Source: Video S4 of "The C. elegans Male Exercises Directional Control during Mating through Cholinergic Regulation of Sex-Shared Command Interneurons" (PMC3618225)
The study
The authors ask which neurons and receptors set forward or backward movement in C. elegans males during mating, using laser ablation of cells, mutants and light-driven channels.

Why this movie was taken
It is a control for the optogenetic tests. One adult male, without a mate, is filmed in a single transmitted-light view. He carries ChR2-YFP, a blue-light-gated cation channel, under the nlp-14 promoter (male-specific interneurons PVY and PVX, plus some other neurons), in a him-5; lite-1 background; the lite-1 mutation reduces the worm's own avoidance of blue light. He was grown without all-trans retinal, the cofactor ChR2 needs to function. Assay flashes were 500 ms of blue light (470/40 nm), given during forward movement. Punc-122::GFP, the co-transformation marker, labels coelomocytes, which appear as fluorescent spots on the body during the flash. At the start the head is left, the tail right. The printed clock runs from 0 to 6.280 s; playback is slowed. No scale bar.

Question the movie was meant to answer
How does this male move before, during and after the blue light?

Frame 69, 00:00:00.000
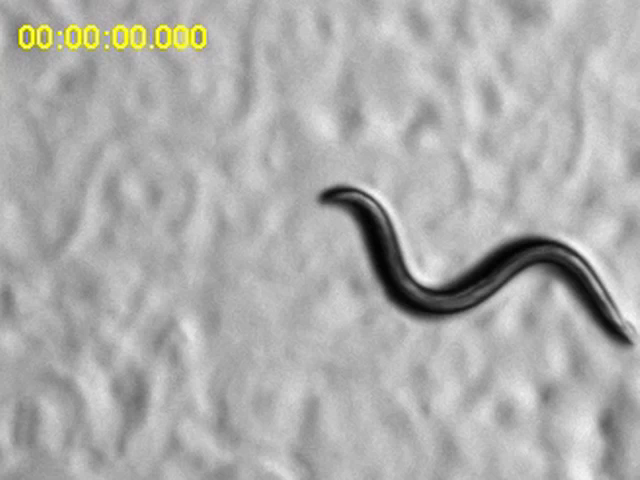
This adult male crawls by passing dorsoventral bends along his body: body-wall muscle contracts on one side while GABAergic motor neurons relax the opposite side. From other work, B-type motor neurons, driven largely by AVB and PVC, send bends from head to tail for forward crawling, while A-type neurons, driven mainly by AVA, send them from tail to head for backing. During mating, sensory neurons in the male tail feed into this circuit so that he can back along his partner; the male-specific interneurons PVY and PVX are candidate links to the command neurons.

Here the nlp-14 promoter puts ChR2-YFP in those cells and some others, but without retinal the channel should barely conduct. The flash therefore tests whether blue light itself, or expression of the protein, changes direction; lite-1 reduces the worm's own light avoidance. If neither matters, he should keep going forward.

At time zero, his body holds alternating bends from the curved head to the tapering tail, the posture of a worm with an active crawling pattern rather than a limp or coiled one. One frame cannot show which way the bends travel. No coelomocyte GFP spots are visible, consistent with the blue light being off, so this is his baseline.

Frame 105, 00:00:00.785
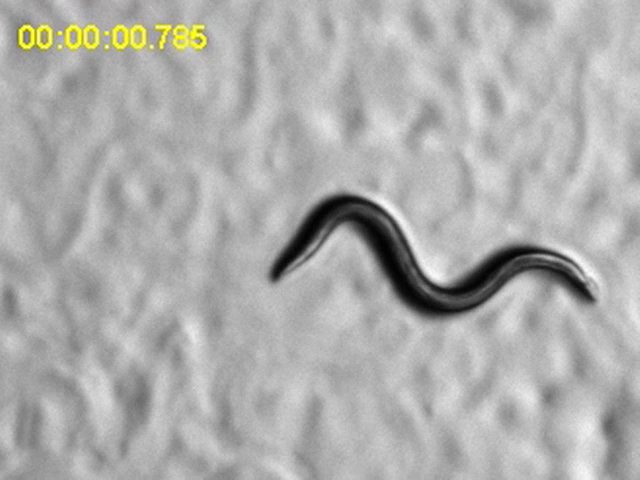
The male is crawling forward: his head leads onto new agar and his tail follows the path already laid down by his body, advancing roughly an eighth of a body length in 0.785 s. The bends stay almost fixed on the agar while he slides through them, so along his body each one is passing from head to tail. This settles the direction the first frame left open and probably reflects AVB/B-type drive outweighing AVA/A-type drive.

The head starts each new bend. It curls further to one side until about 0.48 s, then the tip swings back and the neck straightens, so muscle activity there is probably switching sides. In other work, B-type neurons sense the bend just ahead of them and bend their own segment the same way, relaying the wave backward.

No coelomocyte GFP is visible, so this is still pre-flash behaviour: steady forward crawling, the state required for the test.

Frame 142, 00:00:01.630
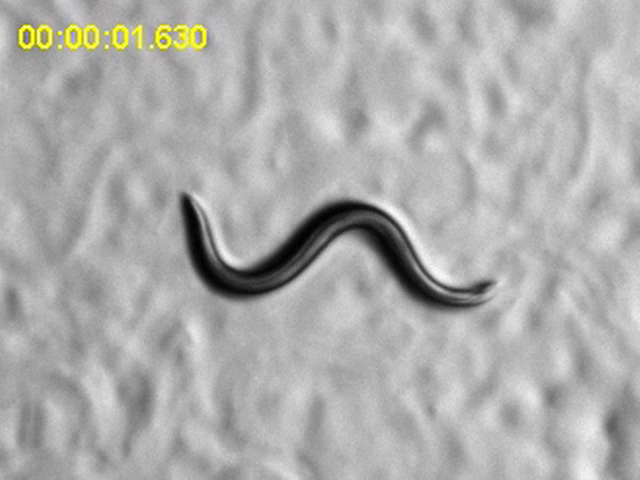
The male is still crawling forward, and his head has completed the switch in bending that began before 0.785 s. From nearly straight, the head turns to the opposite side and deepens steadily into a full new bend by about 1.5 s, so muscle there has probably swapped its contracting side. By 1.630 s the neck still holds that bend, but the very tip has straightened. In other work, SMD and RMD head motor neurons drive such swings.

The older bends stay nearly fixed on the agar as he slides through them. The one just behind his neck at 0.785 s now sits near mid-body, and the rearmost has run off the tail, which retraces the body's path. He advances almost a third of a body length in 0.85 s, about twice as fast as before; without light this is probably ordinary speed variation, so speed alone would be a weak readout of the flash.

No coelomocyte GFP is visible, so the baseline remains uninterrupted forward drive, with no pause or reversal.

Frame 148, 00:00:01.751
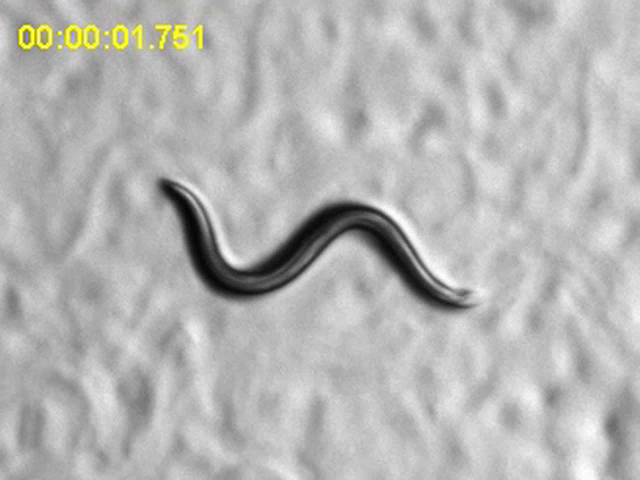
The male's head has begun the next half-cycle of forward crawling. The nose, which started to straighten near 1.57 s, now curves toward the side it favoured at the start, while the neck behind it still holds part of the older bend. Muscle at the very front has therefore probably switched sides first, as expected if each wave starts in the head and is passed backward. The previous switch began near 0.5 s, so half a cycle takes roughly 1.0 s in this animal, including his slower start.

The two large body bends stay almost fixed on the agar as he slides through them, and his tail advances about a twentieth of a body length along the same track, partly unwinding its last curve. Forward drive thus continues at about the same pace. The field is only just brightening at 1.751 s, so the blue light is arriving now, with coelomocyte GFP not yet visible. This head swing began before the light and should not be mistaken for a response to it.

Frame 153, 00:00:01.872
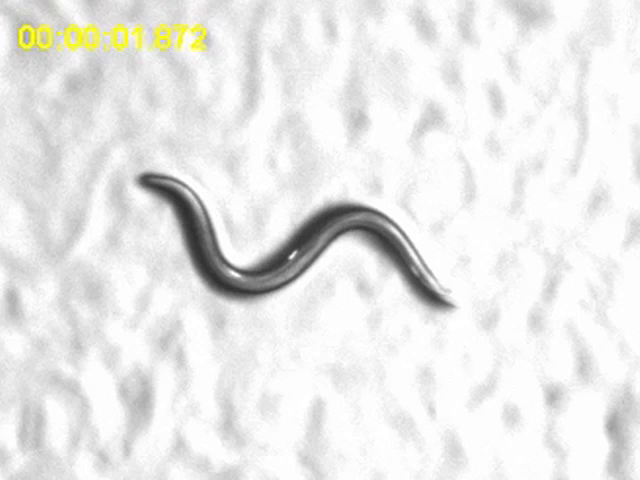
The blue light has now reached the male, and he is still crawling forward. Coelomocytes, scavenger cells in his body cavity, first show their GFP by 1.812 s as spots in the front half and near mid-body, and they glow more strongly at 1.872 s, when a spot nearer the tail can also be made out. The field was already slightly brighter at 1.751 s, so the flash began about then, and his paler body reflects the added light rather than any change in the tissue.

The head carries on with the swing it began before the light, curving further toward the same side as the new bend spreads into the neck. The older bends stay nearly fixed on the agar, and head and tail each advance about a twentieth of a body length, matching the unlit pace.

In other work, ChR2 with retinal opens within milliseconds, but a switch from AVB/B-type to AVA/A-type drive takes longer to appear as movement. About 0.12 s of light is therefore too early to rule out a response; so far, there is no pause or reversal.

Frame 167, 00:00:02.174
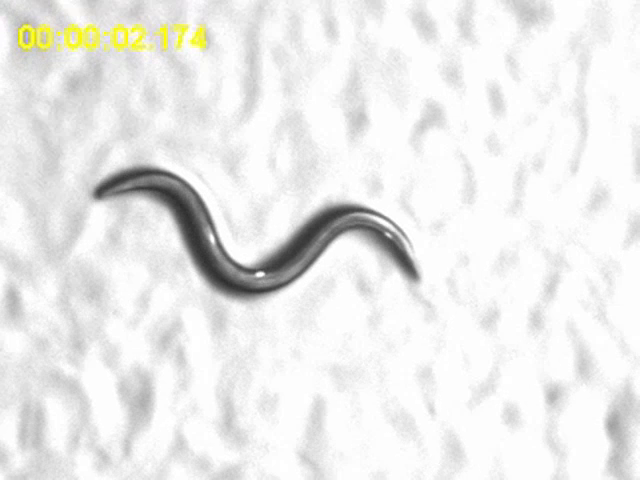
The male is still crawling forward about 0.4 s into the light, with no pause or reversal, so AVB/B-type drive probably still dominates. His coelomocytes, still glowing, act as markers fixed in his body. The one that lay on the slope behind the front bend slides into the trough of that bend, while the trough itself barely moves on the agar: each bend is passing tailward along him. His head deepens the half-cycle it began before the flash, and the new bend fills the neck.

He advances about a tenth of a body length in 0.30 s, and the coelomocyte's steps shorten by roughly a third. A weak light effect could cause this slowing, but his unlit speed also varied, so ordinary variation is as likely.

In the study's companion movie, a retinal-fed male carrying the same transgene starts to back within about 0.1 to 0.2 s of light. Continued forward movement here therefore fits a channel that barely conducts without retinal, though a delayed response remains possible.

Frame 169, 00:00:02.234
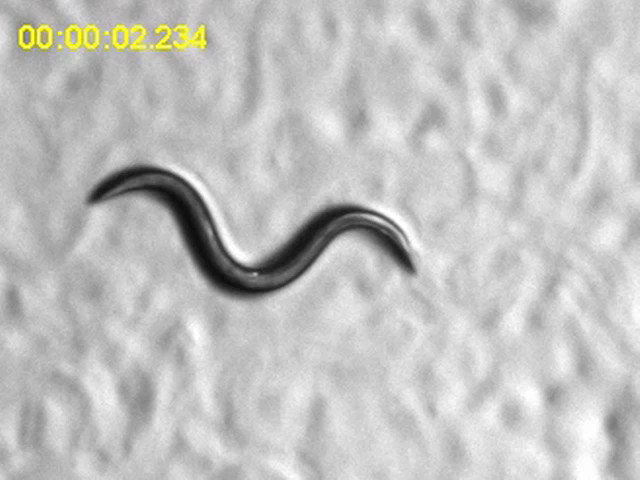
The blue light is going off, and the male has crawled forward through the whole flash. His coelomocyte GFP, bright at 2.174 s, has nearly vanished by 2.234 s. Fluorescence stops almost at once without excitation, and the faint spot left is the mid-body coelomocyte, a step further headward, still lit by the last of the light. With onset near 1.75 s, the flash lasted roughly 0.5 s, as intended.

Head and tail each advance about a fiftieth of a body length along the body's path in 0.06 s, much the same pace as late in the light, and the head keeps curling toward the side it chose before the flash. AVB/B-type drive therefore probably persisted throughout.

In other work, ChR2 closes within tens of milliseconds in the dark, but the command neurons it excites can stay active longer. The next second must therefore stay free of reversal before a delayed response can be judged unlikely.

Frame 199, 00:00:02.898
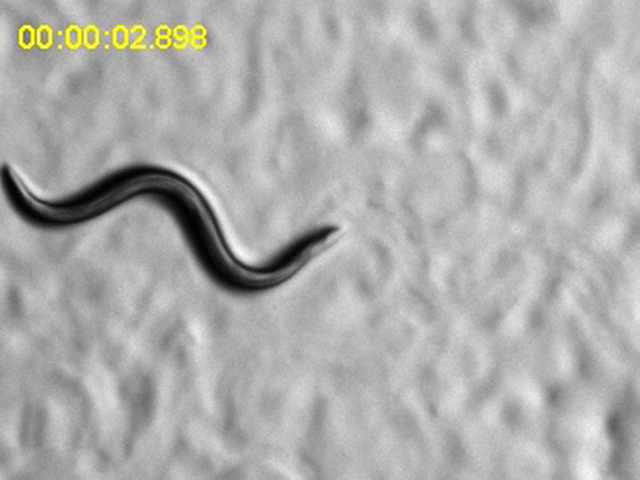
The male keeps crawling forward for about 0.66 s after the light goes off, so a delayed reversal now looks less likely. AVB/B-type drive has probably outweighed AVA/A-type drive throughout. This is what would be expected if ChR2 without retinal barely depolarizes the nlp-14 cells and the lite-1 male largely ignores the light itself.

His wave generator also completes a normal switch: the head tip straightens from about 2.4 s, then bends to the opposite side and deepens by 2.898 s. The older bends stay nearly fixed on the agar while his tail follows through, and the rearmost bend runs off it. He advances about a quarter of a body length, close to his faster unlit pace, so any slowing during the flash did not persist.

This head switch came roughly 0.8 s after the last, somewhat sooner than the 1.0 s of the first half-cycle, which included his slower initial crawling.

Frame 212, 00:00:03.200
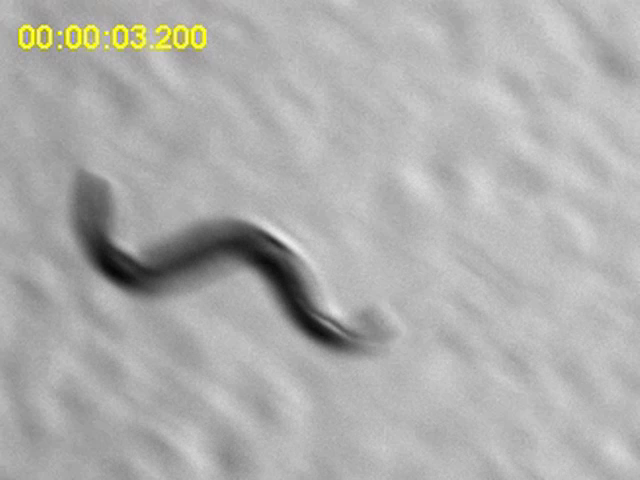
The male is still crawling forward almost 1 s after the light went off, so the window set for a delayed reversal has nearly closed without one. His whole body seems to drift tailward from about 3.0 s, but the agar texture shifts and smears with him, so the stage is being moved to keep him in view and this is not backing.

Judged against his own bends, which mark the agar track, his head has pushed further beyond the front bend and his tail has drawn in toward the rearmost one. Both ends advance by roughly a tenth of a body length in 0.30 s, within his earlier range, although blur makes this approximate. The neck still holds the half-cycle begun after the flash, while the nose, smeared by the stage movement, appears to be uncurling from it, so the next switch may be starting.

Bends therefore still run from head to tail, and AVB/B-type drive probably persists, as expected if ChR2 without retinal barely excites the nlp-14 cells.

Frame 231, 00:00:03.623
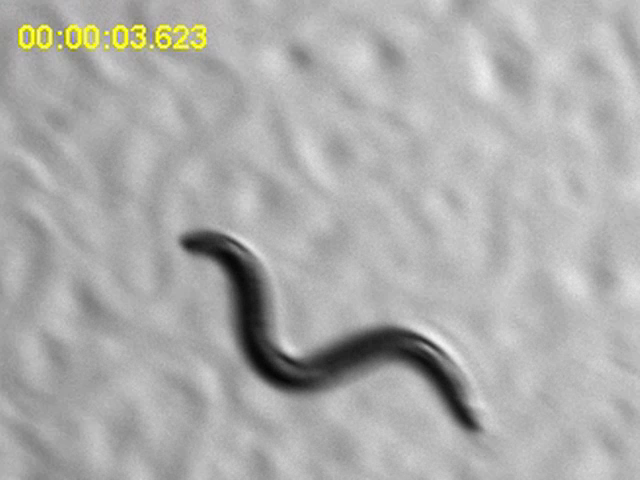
The male is still crawling forward about 1.4 s after the light went off, so the one-second window set earlier has passed without a reversal. That makes a delayed response to the flash unlikely. Stage movement still carries him across the view, but from about 3.38 s the agar texture is sharp enough to show his bends shifting with it, so he slides through bends that are nearly fixed on the agar.

His nose completes its switch, visibly bent the new way by about 3.3 s, and the head then curls steadily to the side it took during the flash, probably as head muscle swaps its contracting side. The switch itself probably fell near 3.2 s, about 0.75 s after the previous one and close to his usual interval. Meanwhile the last bend runs off his tail, whose tip now follows the curve of the bend ahead. Both ends advance by roughly a sixth of a body length in 0.42 s, at least matching his unlit pace. AVB/B-type drive therefore probably still dominates.

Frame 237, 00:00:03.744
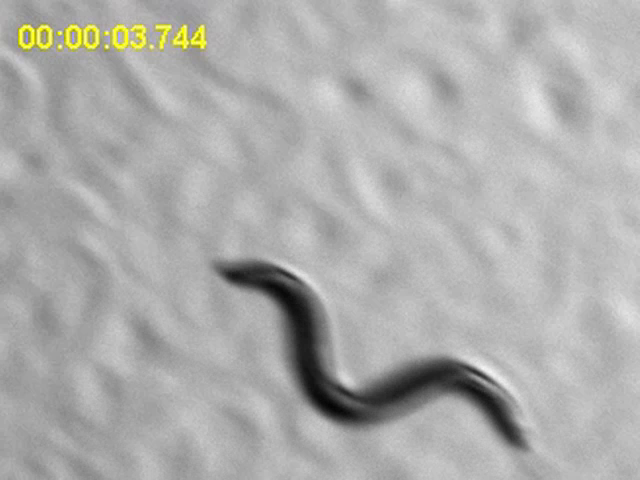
The male keeps crawling forward about 1.5 s after the light went off, still within the half-cycle that began near 3.2 s. His neck holds its bend. The very tip of the nose seems to point slightly away from that bend at 3.744 s, but the stage is moving fastest at this moment and smears the tip along its direction of travel. Measured across the smear and relative to the agar, the nose keeps advancing toward the side of the bend or pauses; it never moves back. No new switch is therefore shown, though a slight easing of contraction at the very front is possible.

His two large bends shift almost exactly with the agar. Relative to it, head and tail each advance by slightly less than a twentieth of a body length in 0.12 s, a little slower than his average unlit pace. With no light on him, this is ordinary variation in speed, and forward drive continues.

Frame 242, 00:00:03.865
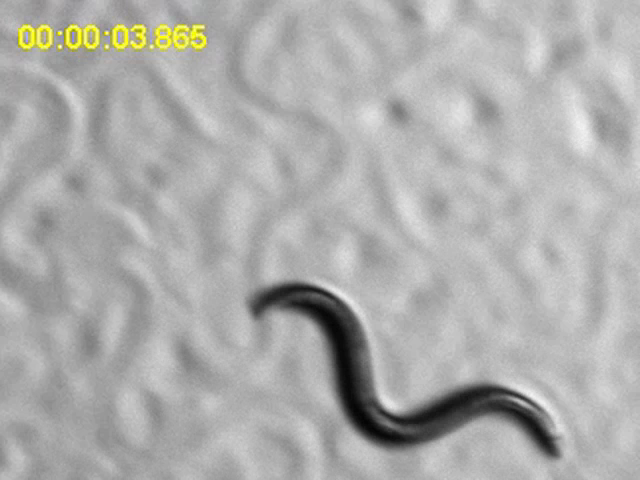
The male's nose curls more clearly into the bend that his neck already holds, so the half-cycle that began near 3.2 s is continuing to deepen at the front. The stage is slowing, and by 3.865 s the tip is sharp enough to show this curl. The straighter look of the nose at 3.744 s was therefore probably smearing, perhaps with a brief slackening of head muscle, and no change of contracting side is shown.

Body movement behind the nose is unaffected: the large bends shift almost exactly with the agar as the stage moves, and head and tail draw along the track by about a thirtieth of a body length in 0.12 s. This is near the slow end of his unlit range, although he is in the dark. Forward drive, probably AVB/B-type, therefore continues about 1.6 s after the light, and such slowing can occur without any flash.

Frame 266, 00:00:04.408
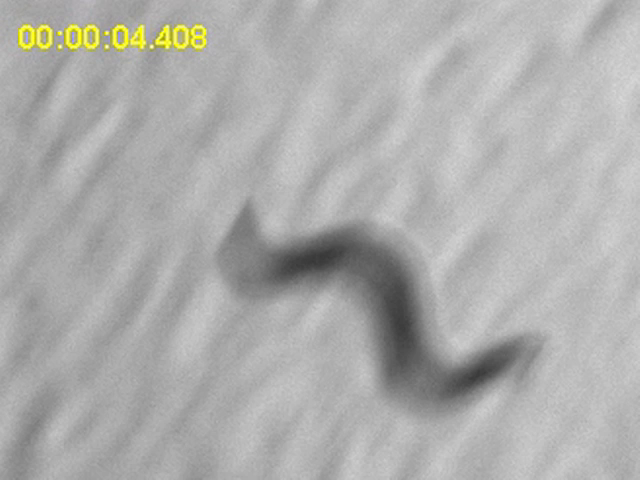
The male is still crawling forward about 2 s after the light went off, and his head now makes a true switch in bending. Between 3.925 and 4.046 s the tip uncurls from the neck's bend. It turns to the opposite side by 4.106 s, wavers near straight at 4.227 s, then bends again by 4.287 s, with the curve now reaching behind the nose. Muscle there has probably swapped its contracting side, about 0.9 s after the turn near 3.2 s, within his usual range.

The stage rests until 4.287 s, giving a clean measure of his travel: the large bends hold their places on the agar while his tail advances about a seventh of a body length in 0.36 s, matching his unlit pace, and leaves a faint groove behind it. Forward, probably AVB/B-type, drive therefore persists. By 4.408 s stage motion smears him too much to judge further head bending or speed.

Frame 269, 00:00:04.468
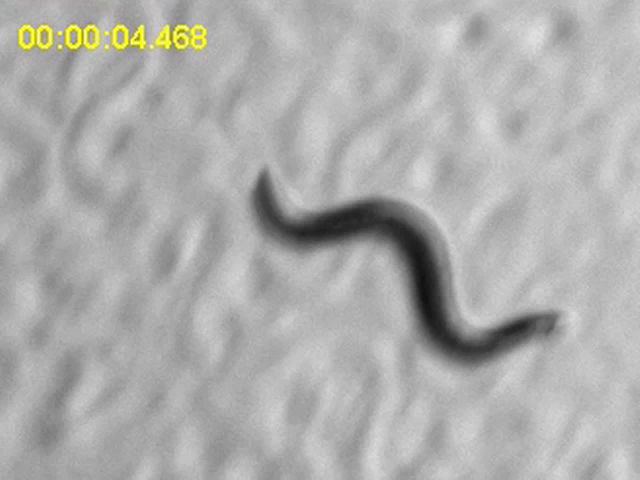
The male's head switch has become a full new bend: its curve now runs from the nose into the neck, opposite to the bend behind it. This supports the earlier reading of a true half-cycle, because a foraging flick would have stayed at the nose. Head muscle has probably completed its swap of contracting side, and B-type neurons are probably beginning to pass the bend tailward. The blur at 4.408 s hid how far this had progressed, so some of the bend may already have formed by then.

The older neck bend now lies about a third of the way along his body, as expected if he has kept sliding forward through it. Over 0.06 s, with one frame smeared by stage motion, his pace cannot be measured, but nothing suggests a pause or backing. About 2.2 s after the light went off, his alternating bends remain intact, so AVB/B-type drive probably still dominates.

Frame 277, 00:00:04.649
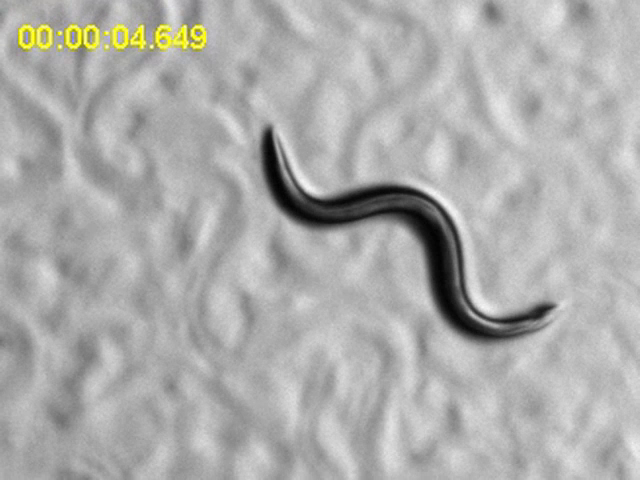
The male is still crawling forward about 2.4 s after the light went off, and the new half-cycle is now passing from head to neck. As the stage slows and the agar texture sharpens, the trough of the front bend keeps almost the same place on the agar while his head pushes beyond it, so more of his body now lies ahead of that bend. This is a tailward-travelling wave, as expected if B-type neurons pass it to the segment behind.

Head and tail each advance by roughly a twentieth of a body length in 0.18 s, within his unlit range, though blur at the start makes this approximate. The nose no longer curls deeper; it holds a shallow curve to the same side as the neck, so contraction at the very front has probably levelled off. No opposite bend is visible yet. Forward, probably AVB/B-type, drive therefore persists without a pause or backing.

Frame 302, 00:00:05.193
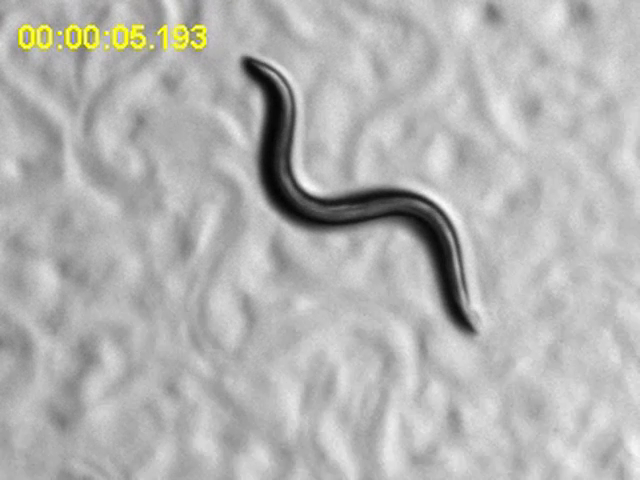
The male is still crawling forward almost 3 s after the light went off, and his head has started the next half-cycle. The nose keeps its shallow curve until about 4.77 s, straightens from 4.83 s, then clearly bends to the opposite side by 5.072 s. By 5.193 s the curve reaches into the neck, more than a nose flick would do, so head muscle has probably swapped its contracting side. This comes roughly 0.9 s after the previous switch, within his variable range.

With the stage at rest, the two large bends barely move on the agar while he slides through them, and the rearmost bend runs off his tail, which straightens into the track ahead. Head and tail each advance by nearly a fifth of a body length in 0.54 s, close to his usual unlit pace. Generation of bends at the head and their passage tailward thus remain coupled, as expected if AVB/B-type drive still dominates. The field is just beginning to brighten at 5.193 s, though no coelomocyte GFP is visible yet, so the switch preceded the light now arriving.

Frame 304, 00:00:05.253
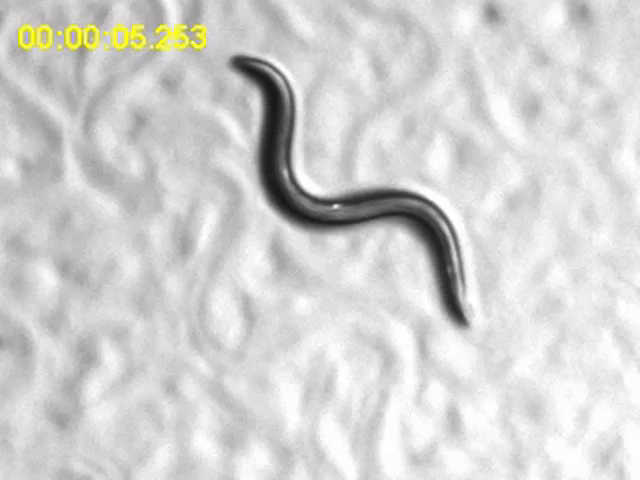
A second flash of blue light has begun, so the male is being tested again while crawling forward. The field brightened slightly at 5.193 s, and by 5.253 s his coelomocyte GFP appears as a bright spot just behind the front bend and fainter ones ahead of it and nearer the tail. He was crawling without backing for about 3 s between flashes, so this trial starts from the same forward state as the first.

His head curls further to the side it chose before the light came on, which makes this curl a continuation of the existing half-cycle. The large bends hold their places on the agar while head and tail each advance about a fortieth of a body length in 0.06 s, matching his unlit pace.

Under about 0.12 s of light is too short to expect a clear change of direction. If ChR2 without retinal barely depolarizes the nlp-14 cells, AVB/B-type drive should again persist; the next half second will test that.

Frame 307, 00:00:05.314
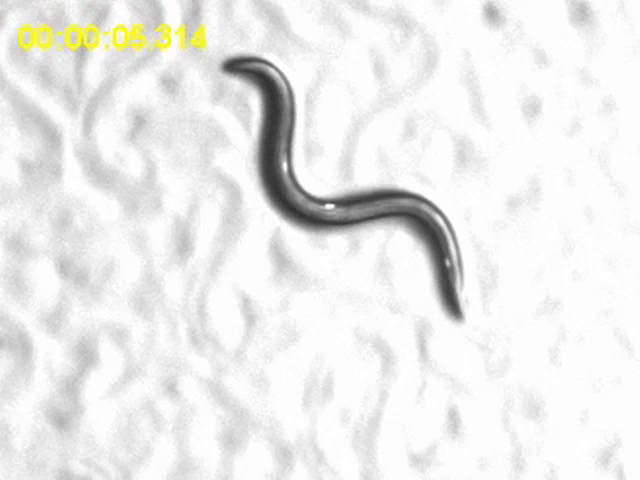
The male is still crawling forward about 0.12 s into the second flash, with no pause or reversal. His three visible coelomocytes all shift headward by about a sixtieth of a body length, while the large bends stay almost fixed on the agar. His front, middle and rear are therefore sliding together through the bends, so AVB/B-type drive probably still dominates. Head and tail also advance by roughly a fiftieth of a body length, near his pace just before the light.

His head curls more tightly to the side chosen before the flash, as muscle there probably keeps shortening in the same half-cycle. The coelomocytes glow more strongly because the blue light is now almost fully on; they cannot have made appreciably more GFP in this time.

At a similar point in the first flash he also kept going, but this is still too early to exclude a reversal here.

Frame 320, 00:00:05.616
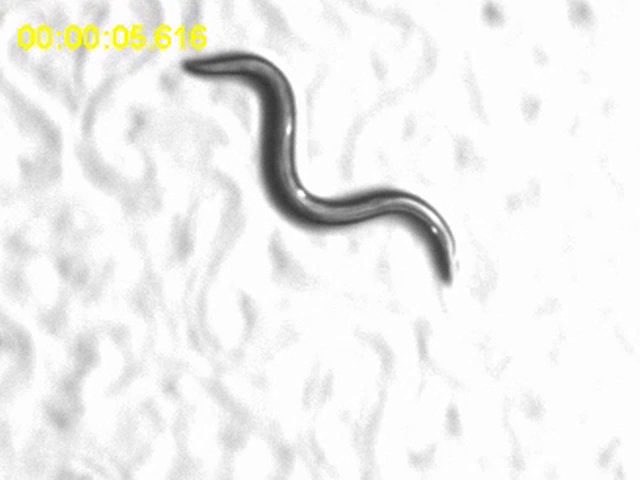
The male is still crawling forward about 0.4 s into the second flash, without a pause or reversal, so AVB/B-type drive probably still outweighs AVA/A-type drive. His glowing coelomocytes all travel headward through bends that stay nearly fixed on the agar; the middle one climbs from the trough of the mid-body bend onto the slope ahead of it. Head and tail each advance by just under a tenth of a body length in 0.30 s, and the tail leaves a faint groove on the path behind it.

He slows as the flash goes on, from about 0.36 to about 0.25 body lengths per second, as he did late in the first flash. He also slowed to about 0.28 in the dark near 3.8 s, with his head bent to the same side and about to uncurl. The slowing is therefore more likely a phase of his undulation than a light effect, although a small added effect cannot be excluded.

His nose uncurls and extends almost straight while the neck keeps its bend, so contraction at the front is probably easing, as it did near 4.0 s before a head switch. This repeat again fits ChR2 that barely depolarizes the nlp-14 cells without retinal.

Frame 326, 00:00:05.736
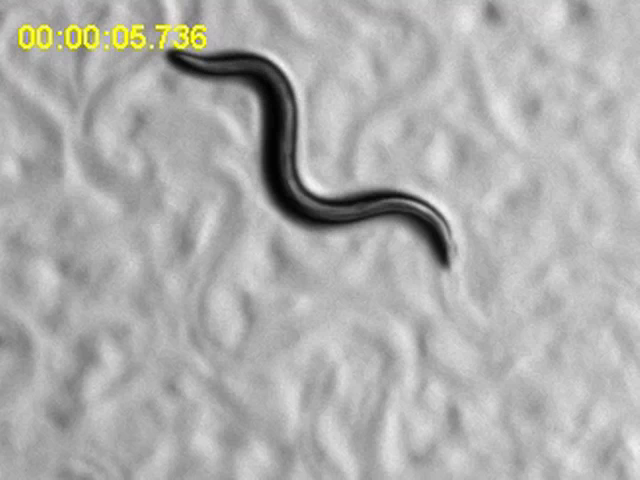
The second flash is ending, and the male has crawled forward through all of it, so AVB/B-type drive probably stayed dominant again. His coelomocyte GFP is dimmer at 5.676 s and gone by 5.736 s; since the field began to brighten at 5.193 s, the light lasted roughly 0.5 s, like the first flash. Head and tail each advance by about a thirtieth of a body length in 0.12 s through bends that barely move on the agar, at the slow end of his range and similar to his unlit pace near 3.8 s.

His nose, nearly straight at 5.616 s, now points slightly to the opposite side while the neck keeps its older bend. Head muscle is probably starting to switch sides, about 0.8 s after the previous switch near 4.9 s, though a brief foraging flick would look the same so far. The uncurling began before the light went off and resembles his unlit swings, so it is unlikely to be an off-response. A delayed reversal remains to be excluded.

